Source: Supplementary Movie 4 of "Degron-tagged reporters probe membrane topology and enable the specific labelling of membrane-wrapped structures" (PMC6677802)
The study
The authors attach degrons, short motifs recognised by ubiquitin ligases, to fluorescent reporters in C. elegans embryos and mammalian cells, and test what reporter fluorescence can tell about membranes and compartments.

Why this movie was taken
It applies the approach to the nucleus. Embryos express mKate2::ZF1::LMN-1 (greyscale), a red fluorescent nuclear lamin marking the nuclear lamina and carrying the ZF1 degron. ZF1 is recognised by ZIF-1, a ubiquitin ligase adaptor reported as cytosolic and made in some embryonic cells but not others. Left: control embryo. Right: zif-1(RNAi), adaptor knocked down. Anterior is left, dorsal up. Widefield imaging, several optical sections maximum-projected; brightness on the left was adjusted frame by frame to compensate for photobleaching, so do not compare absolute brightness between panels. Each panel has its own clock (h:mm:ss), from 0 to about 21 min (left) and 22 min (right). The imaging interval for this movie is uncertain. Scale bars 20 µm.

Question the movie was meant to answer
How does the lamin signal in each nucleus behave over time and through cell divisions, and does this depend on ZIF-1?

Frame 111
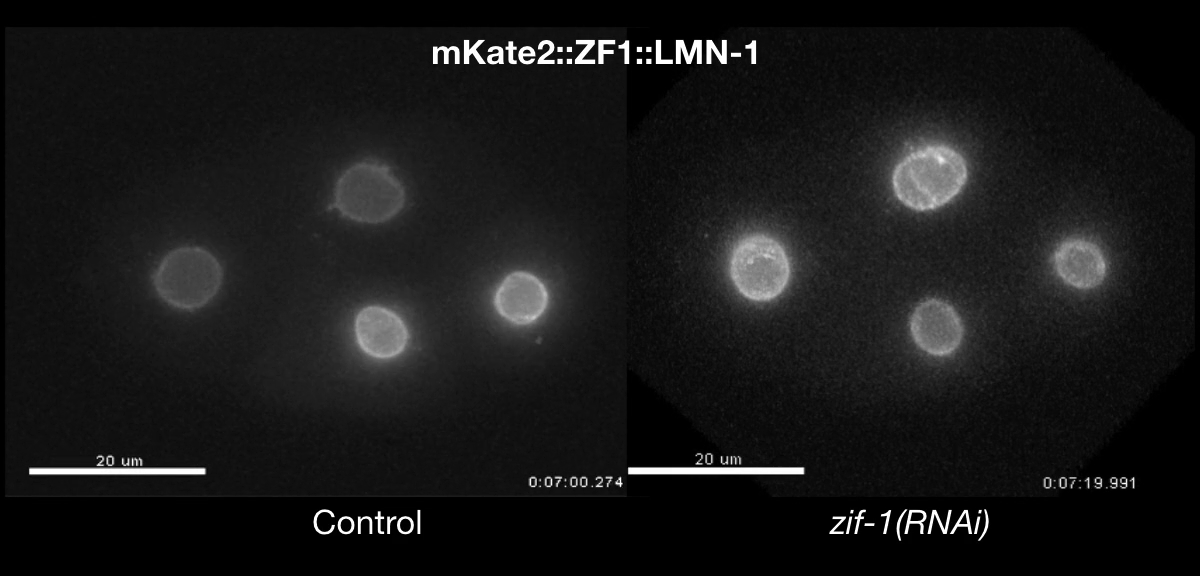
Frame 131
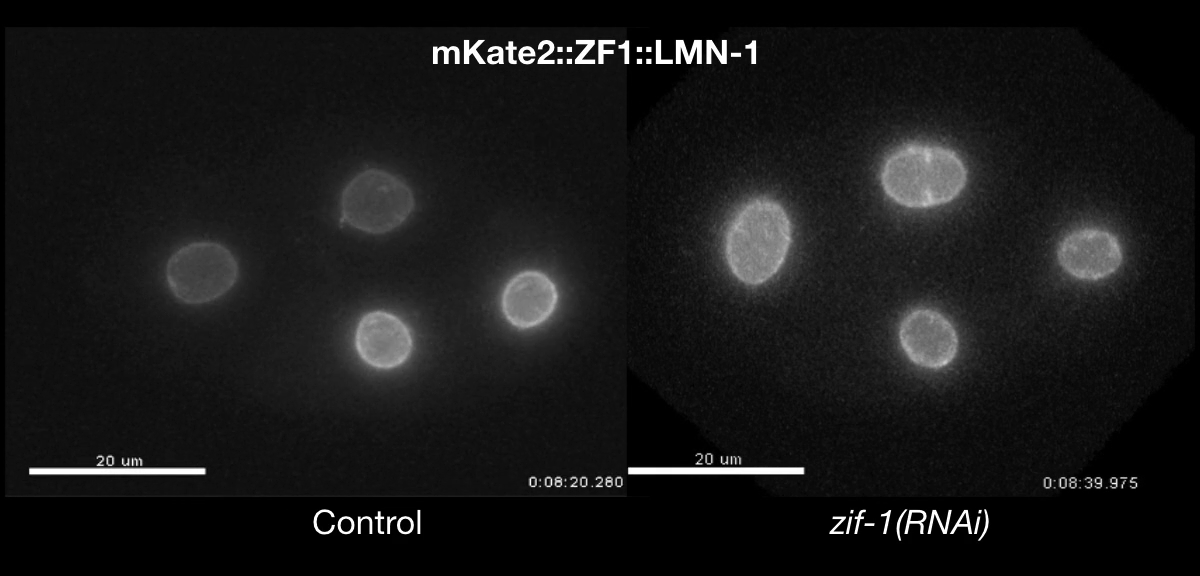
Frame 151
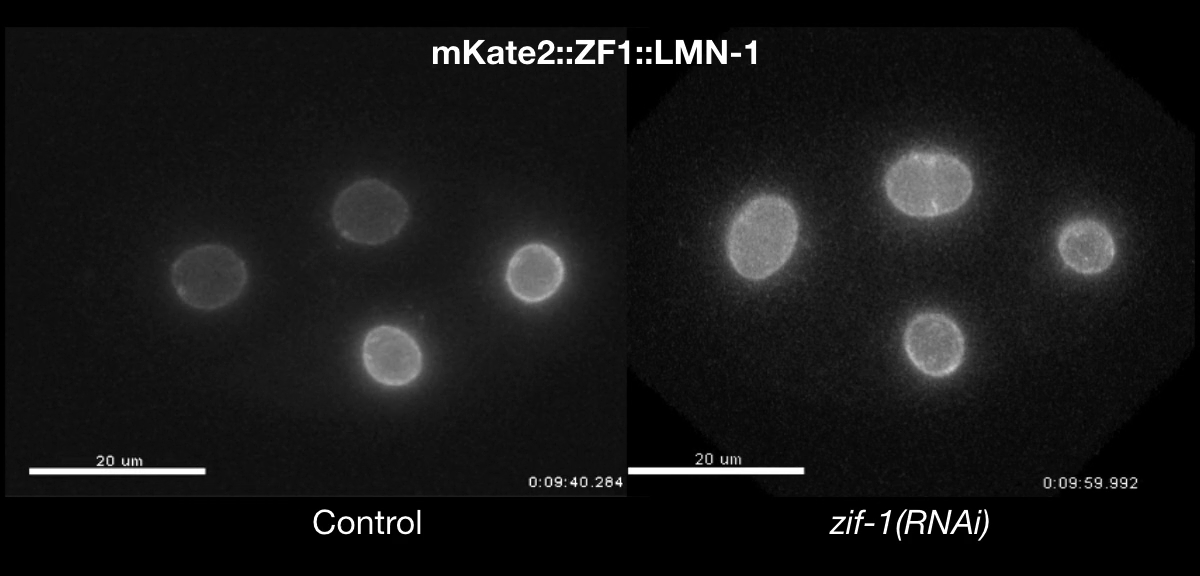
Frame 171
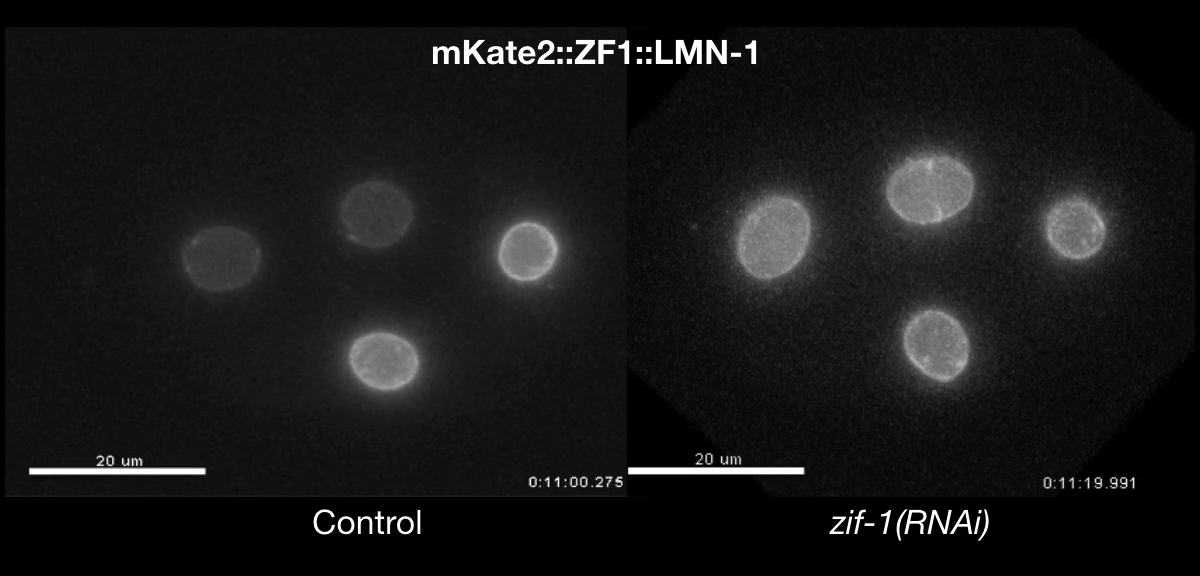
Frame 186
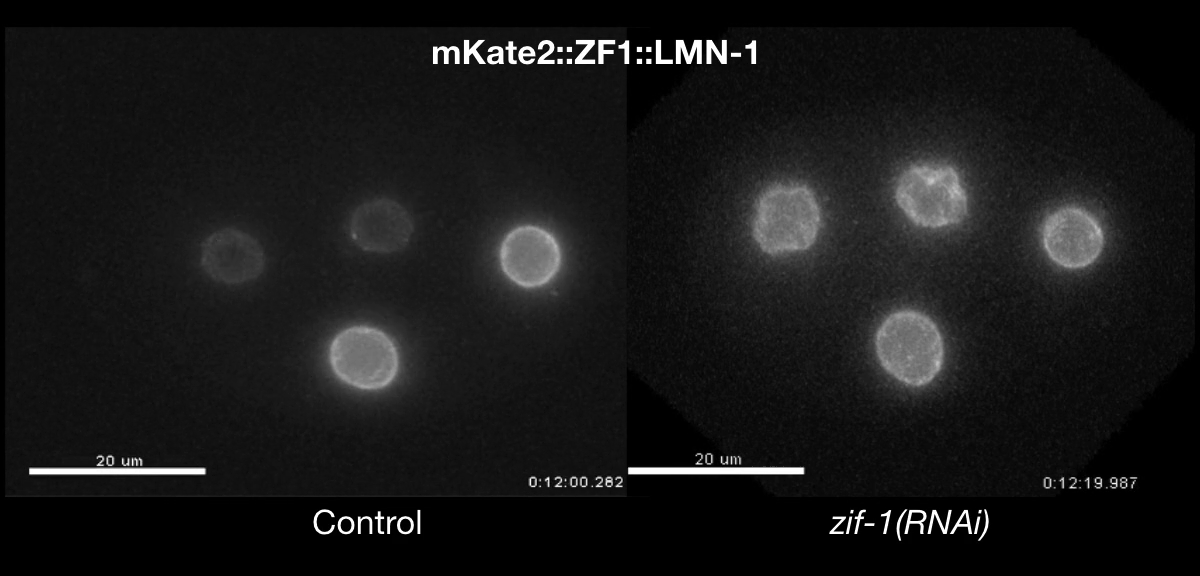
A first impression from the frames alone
Control AB daughters lose tagged lamin slowly while their laminae still look closed. Seen: from about 8:00 to 11:00 the control ABa and ABp rims fade but stay continuous, and the nuclei do not shrink until about 11:20. The earlier notes put the loss at about a fifth of summed signal, against a few per cent in zif-1(RNAi). Background: a cytosolic adaptor should not reach lamin behind a closed envelope. Inference: ZIF-1 may remove lamin that is awaiting import while turnover drains the nucleus, or some adaptor may act inside the nucleus. Either way the shielding would be incomplete. Frame-by-frame brightness adjustment of the control and the single embryo per condition weaken the claim.

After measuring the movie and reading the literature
Tagged lamin fades slowly before nuclei open
In a worm embryo, a lamin carrying a destruction tag slowly dims in the two front cells while their nuclei still look closed; the source paper already measured this slow loss in several embryos and discussed why it happens.

What the movie cannot test comes first: there are no raw 3D totals, no import reporter and no ZIF-1 localisation, so it cannot show that the envelope is sealed or how ZIF-1 meets lamin.

Lamin lines the inside of the nuclear envelope. If ZIF-1 works only in the cytosol, tagged lamin should be safe until the envelope opens for mitosis. The first reader saw it fading earlier in the two front cells.

The fading is real in 2 of 2 front nuclei of one control embryo. From frame 124 to 164, before shrinkage, summed signal fell by 11-20% under four background settings, while EMS rose 7-10% and P2 held steady. Adjusting a whole panel cannot produce that. Rims stayed continuous until breakdown; shrinkage began by about 11:00, slightly earlier than the reader said. In one zif-1(RNAi) embryo neither front nucleus fell comparably (0.93-1.06 across windows and settings). The same measure catches the known large loss at breakdown.

Some measurements go against a simple reading. Summed signal relative to EMS declines equally in both embryos, probably because the knockdown EMS nucleus is filling faster. Mean intensity falls somewhat in the knockdown too. Control front nuclei were still gaining signal until about 8:15. The movie alone therefore cannot fix the rate.

The source paper already contains the finding. It states that interphase levels gradually drop despite an intact envelope, plots this in Fig. 7k,l, and gives 3% per minute in interphase against 11-16% at breakdown. Half-nucleus bleaching showed no significant recovery, and YFP-lamin in the same cells does not drop. Its Discussion proposes undetected nuclear ZIF-1 or undetected lamin mobility into the cytosol. The reader's routes are nearly these two.

Other movies are consistent but few. With cytosolic TIR1, lamin A in one HeLa cell lost 14% in 90 minutes, bleaching not excluded; with nuclear TIR1 another lost 59%. In Movie 3, tagged histone in one ABp nucleus stayed level while untagged histone nearly doubled. Blocked import alone predicts such a plateau; lamin instead falls, so something must also drain or degrade it. That contrast is my inference from single, display-adjusted embryos.

Verdict: observation confirmed in one embryo; incomplete shielding supported, mainly by the paper's larger sample; route unresolved, as in the paper. Little is new. An import reporter, photoconverted lamin and tagged endogenous ZIF-1 would decide the route.

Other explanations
1. Bleaching or brightness adjustment alone (about 5%). Against: opposite trends within one panel; zif-1(RNAi) and YFP::LMN-1 controls in the paper. Not fully excluded for the size of the loss, as raw data are unavailable.

2. Growth, dilution or focus (about 5% as the whole cause). Explains part of the fall in mean. Against: fixed-circle sums also fall, and zif-1(RNAi) nuclei grow without a matching loss.

3. Blocked import only, with no drain (about 5% as the whole cause). Predicts a plateau; 2 of 2 AB nuclei fall. In Movie 3, tagged histone in ABp is level (10,421 at frame 42, 11,268 at frame 70) while untagged rises from 20,493 to 36,768 (1 nucleus each).

The next three are routes within the best explanation; none can be chosen.

4. ZIF-1 inside the nucleus. For: nuclear TIR1 removes lamin A from a closed nucleus (0.41 left at 90 min; Fig. 8, n = 40). Against, weakly: level tagged histone, where import may hide a loss.

5. Lamin turnover or export. Against: no significant recovery after half-nucleus bleaching, n = 3-5, though the plotted ratio drifts from about 0.2 to 0.3 in about 3 min and export was not measured.

6. Early leakiness of the envelope. Not tested; a continuous rim shows shape, not a seal.

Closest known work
PMC6677802, the source paper, opened. Same reporter, cells, slow interphase loss and zif-1 dependence; it proposes nuclear ZIF-1 (the same as the reader's second route) and lamin reaching the cytosol (close to the first). What is left as new: only the wording about lamin awaiting import, untested.

Seen in search only, not opened: PMC6945041, PMC4689222 and PMC9526053 (C. elegans auxin degrons); PMC6384026 (zGrad, whose abstract reports degradation of nuclear GFP-tagged proteins in zebrafish). None was seen to address interphase access of ZIF-1 to lamin.

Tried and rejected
- Local-median background: subtracts part of each nucleus, replaced by annulus background, then checked with fixed circles and four background settings.
- Window to frame 169 as a pure interphase window: rejected, since nuclei are already shrinking; frames 124-164 used instead.
- First tracking of Movie 3: seeds misplaced, discarded; a check replaces it. Its tagged ABa track jumps at frame 70, where the polar body lies next to the nucleus, so ABa is not used there.
- Summed AB/EMS ratio as proof of ZIF-1 dependence: it came out against, equal in both embryos.
- Searches for another paper on interphase ZIF-1 access found none beyond the source.

